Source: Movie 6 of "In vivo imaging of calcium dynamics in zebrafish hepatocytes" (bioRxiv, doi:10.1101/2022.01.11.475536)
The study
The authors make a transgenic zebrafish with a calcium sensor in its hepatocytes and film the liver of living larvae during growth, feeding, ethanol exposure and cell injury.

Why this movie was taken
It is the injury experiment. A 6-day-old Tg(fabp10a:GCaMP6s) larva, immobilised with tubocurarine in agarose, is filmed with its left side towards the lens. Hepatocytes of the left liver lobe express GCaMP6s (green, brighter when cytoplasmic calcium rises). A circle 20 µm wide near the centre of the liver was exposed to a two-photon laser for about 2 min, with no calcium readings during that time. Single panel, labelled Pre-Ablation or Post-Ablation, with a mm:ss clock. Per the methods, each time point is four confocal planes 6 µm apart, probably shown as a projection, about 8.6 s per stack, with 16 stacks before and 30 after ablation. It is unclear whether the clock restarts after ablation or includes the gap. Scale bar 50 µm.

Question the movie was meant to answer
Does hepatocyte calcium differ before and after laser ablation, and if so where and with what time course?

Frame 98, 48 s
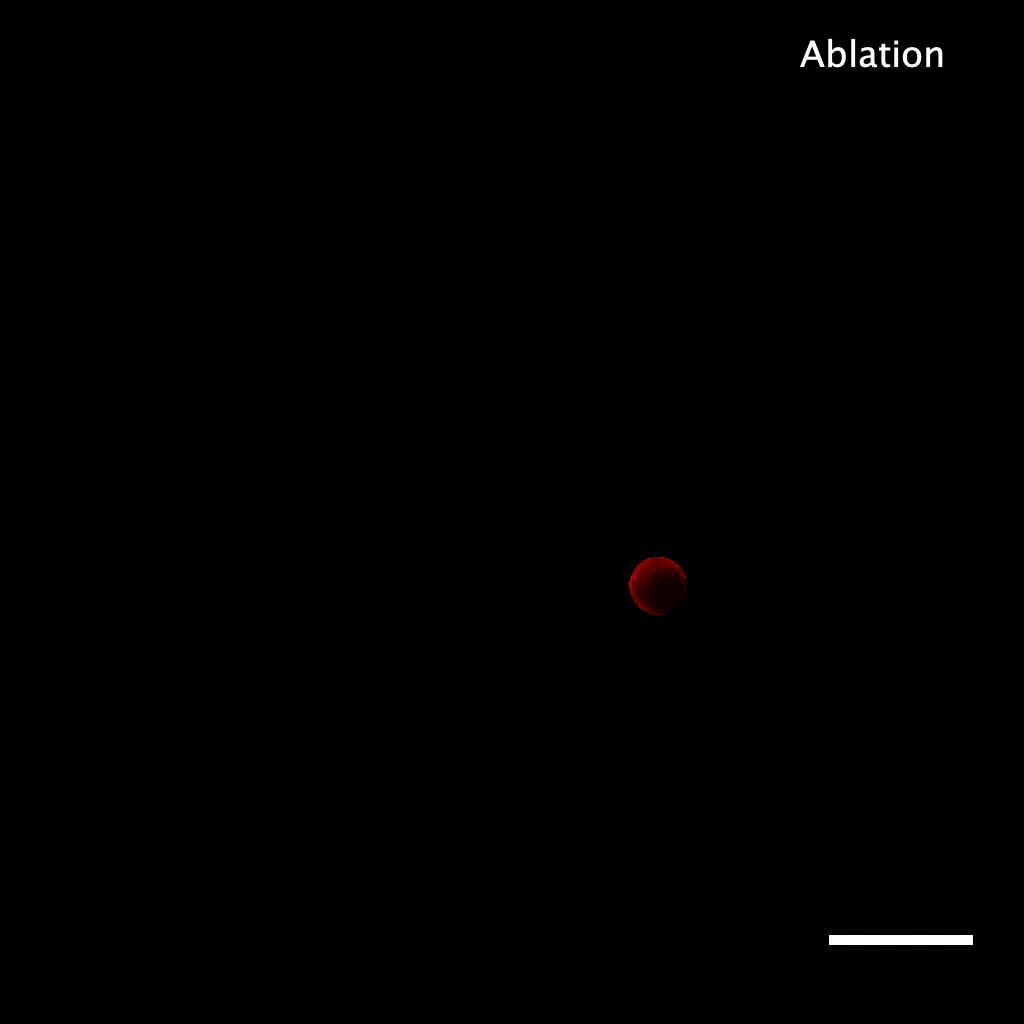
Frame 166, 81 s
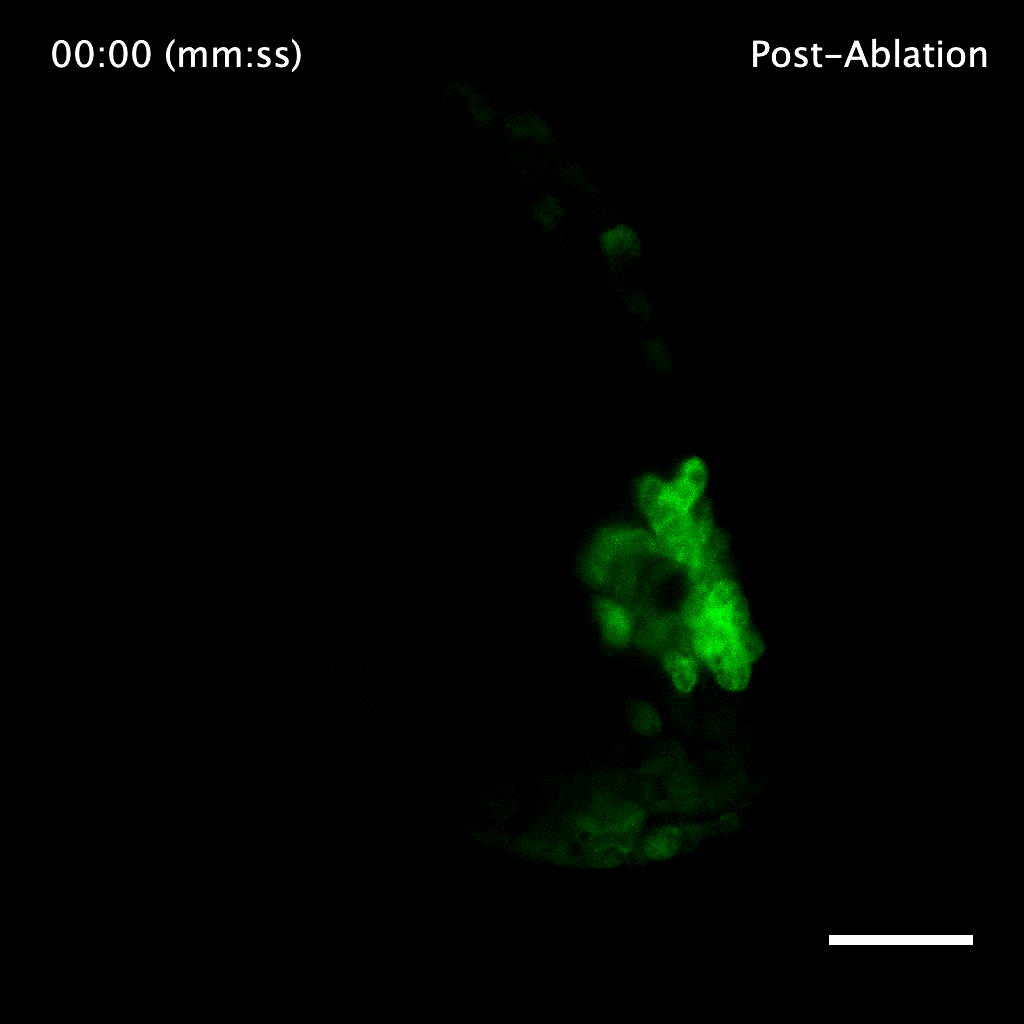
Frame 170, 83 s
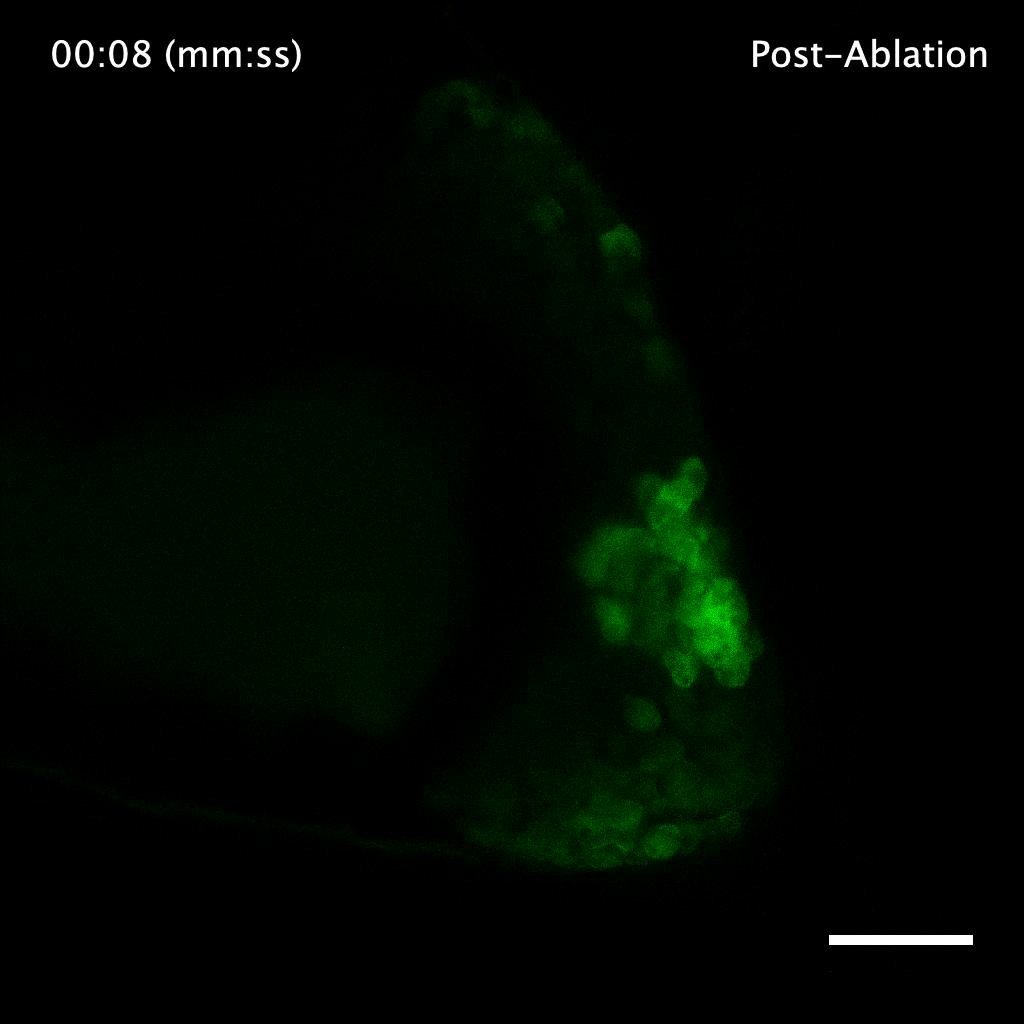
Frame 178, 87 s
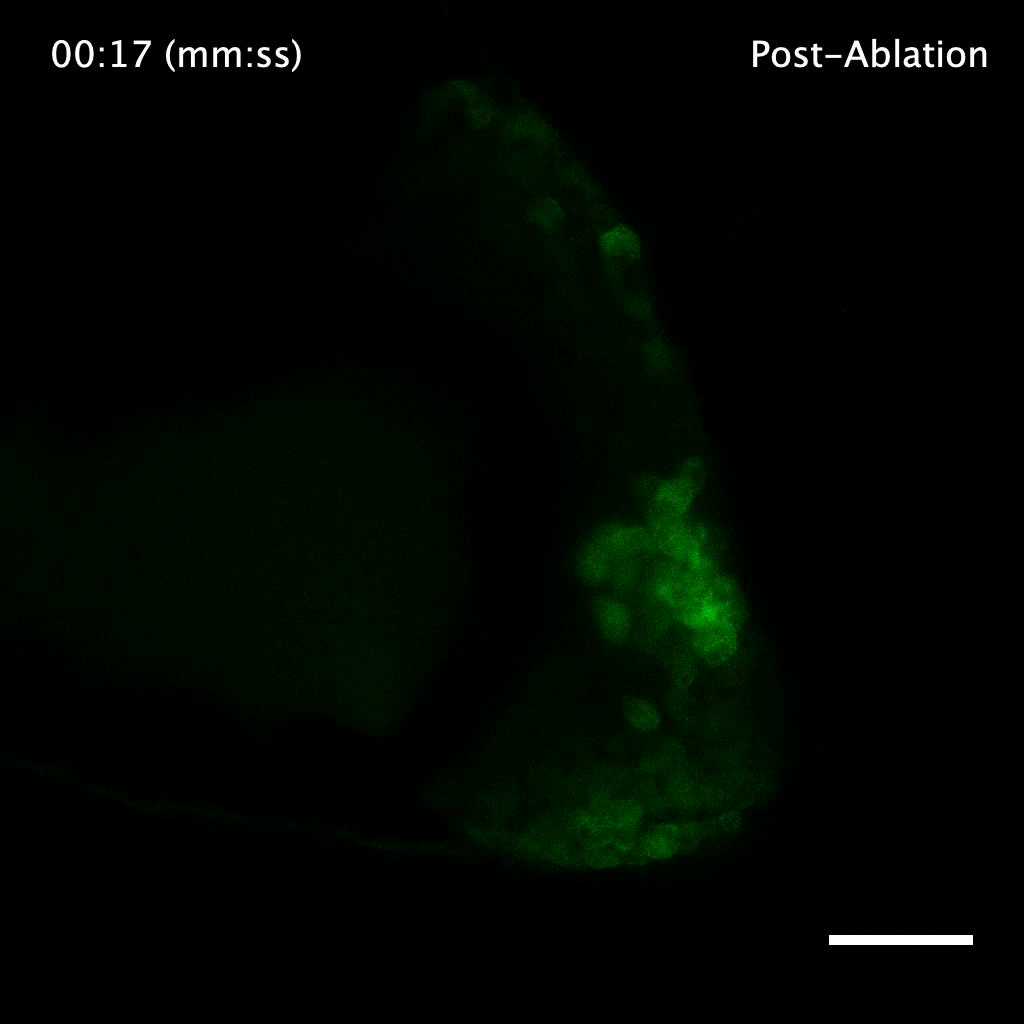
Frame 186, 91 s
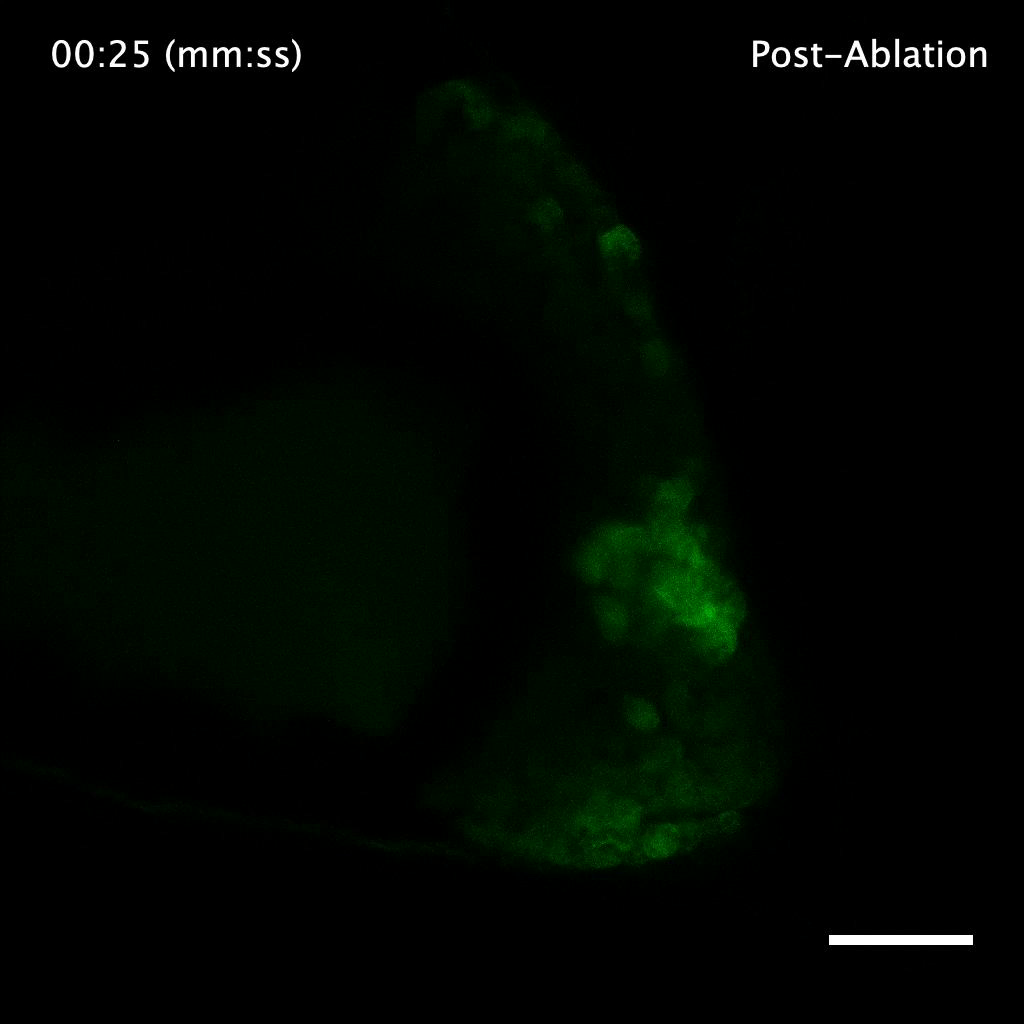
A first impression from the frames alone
The fast calcium fall seems tied to the end of irradiation, not to the first damage. Seen: the irradiated circle has already lost much of its light by frame 98, and the ablation segment runs on past that. Yet when recording resumes at clock 00:00, cells up to about 45 µm away are still very bright, then lose roughly half or more of their signal within one or two stacks. Inference: with recovery this quick, a single pulse at the start of a roughly 2 min exposure should already have faded in the outer cells. This suggests they were stimulated throughout scanning (continued ATP release, repeated damage, heat or light-induced oxidants), or that the decisive rupture came late. If so, the decay reports removal of a source rather than a passing wave. The length of the gap and the playback speed of the ablation segment are unknown, and the first image of each recording is displayed differently, so the first drop may be overstated.

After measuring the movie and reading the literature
Liver calcium is falling when filming resumes
In the one zebrafish liver filmed, cells around a two-minute laser injury are bright and already dimming when filming resumes, the farthest ones fastest, but the movie cannot tell whether stopping the laser caused the fall, because a single release of signal more than a minute earlier fits the timing equally well.

Cells around a wound raise their calcium, and the way that signal ends might reveal what sustained it. The first reader proposed that here the fall follows the end of laser scanning, not the first damage. The decisive test went against this: a model in which one release occurred 75 s before filming fits the falls as well as a source lasting until about laser-off (rms 12.1 against 13.7-14.1). Neither fits well, so the movie cannot choose.

The observation itself holds, in one animal. The core of the irradiated circle has gone dark by image 8 of 20 and scanning continues. When filming resumes, signal reaches about 46 µm. All 10 of 10 segmented patches fall by the next stack. Beyond 25 µm, 5 of 5 lose more than half within two stacks, though only 1 of 5 within one; 0 of 5 nearer patches do. The first stack uses a different grey scale, but after correction the near band matches the published trace, and the fall persists in stacks that share one scale. Drift and bleaching are too small.

The fall clears from the outside in, unlike the tail of a simple outward pulse. A graded damage signal dropping below threshold explains this, and ATP is plausible but untested. Carrying the upper arm's decay backwards puts the start of the visible decline within about 15 s, or 31 s under a generous sensor limit, and part of the circle re-brightens in the last scans. These favour something late. But a saturated plateau can follow an early release and then fall quickly; in Movie 2, 27% of spontaneous tile events stay high for about 90 s or longer. The upper arm is also the tidy case: the lower-right arm is not exponential.

Two small areas, about 24 and 27 µm from the centre, rose again 34-52 s after filming resumed. Most patches did not, so this qualifies the paper's 'single spike' only locally. It does mean that some signalling outlives the laser.

The source paper already plots the decay near the wound and suggests release and clearance of ATP. It does not analyse distance or scan timing. In fly epidermis, a laser wound gives a response of similar reach that clears far-to-near, with some cells oscillating once, over many minutes. What remains new is that pattern in living liver, with a faster outer decay, seen once. A dependence on laser-off is possible at about 15%; imaging during exposures of different lengths would settle it.

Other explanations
1) Early release with a saturated plateau that then falls quickly (about 45%). For: bolus fits at 75 s; in Movie 2 27% of 2,274 uncensored tile events last 3 or more frames at half-height, about 90 s or longer (tiles are not independent cells); fly wounds stay high for minutes. Against: core light fell early, but release from it was not measured.
2) Late rupture or second damage (about 25%, part of the 40% for late drive). For: late brightening in images 17-20. Against: the dark core already exists by image 8; living tissue moving into the circle would look the same.
3) Simple outward travelling pulse (about 5%). Against: far patches clear first.
4) Display scale: rejected as the main cause; the fall persists on same-scale stacks and matches Fig 3F.
5) Heat or light-induced oxidants: untestable here.
6) Sensor non-linearity: GCaMP6s is cooperative (established knowledge), so light falls faster than calcium and recovery looks quicker than it is.

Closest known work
Nearest: PMC3629559 (opened), laser wound of fly embryo epidermis. Same: reach 39 µm, resolution distal-to-proximal with margin cells last, about 30% of cells oscillating once during resolution. Differs: decay takes 830 s; epidermis. Left as new: only the same pattern in living liver, with faster outer decay, in one animal.
PMC8476025 (opened): damage zones graded with distance around pulsed-laser wounds in fly pupae; concerns the rise, not the fall.
PMC4424843 (opened): 90 s two-photon scan in mouse cortex, microglial transients about 25 s; scan end not examined.
PMC2324058 (opened): a 15 ms femtosecond exposure starts oscillations in target and neighbouring cells that outlast it, which speaks against needing continued irradiation; cultured cells.
PMC4686426 (opened): ATP gradient from wounded cells in culture. PMC10987586 (opened): hepatic extracellular ATP in zebrafish, no laser experiment in the passages returned.

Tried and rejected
Source-ends-at-laser-off model: no better than an early bolus, so my earlier 60% for late drive and 30% for laser-off were lowered to 40% and 15%.
Display scale, drift and bleaching as the cause of the fall: excluded.
Re-rise as a general feature: not supported; at patch level the largest re-rise is 6.6 (1 of 10 patches above 5), below the pixel-level null maximum, so it is confined to two small areas. Local shift is 2.8 px between stacks 1 and 2 and at most 0.2 px later; out-of-plane movement is not excluded.
Spontaneous transients as a recovery clock: 45 s sampling is too coarse.
Matching the last ablation image to post-ablation stacks: r 0.65, -0.12, -0.76, inconsistent.
Ten searches found no test of scan-end dependence in liver; limited search.

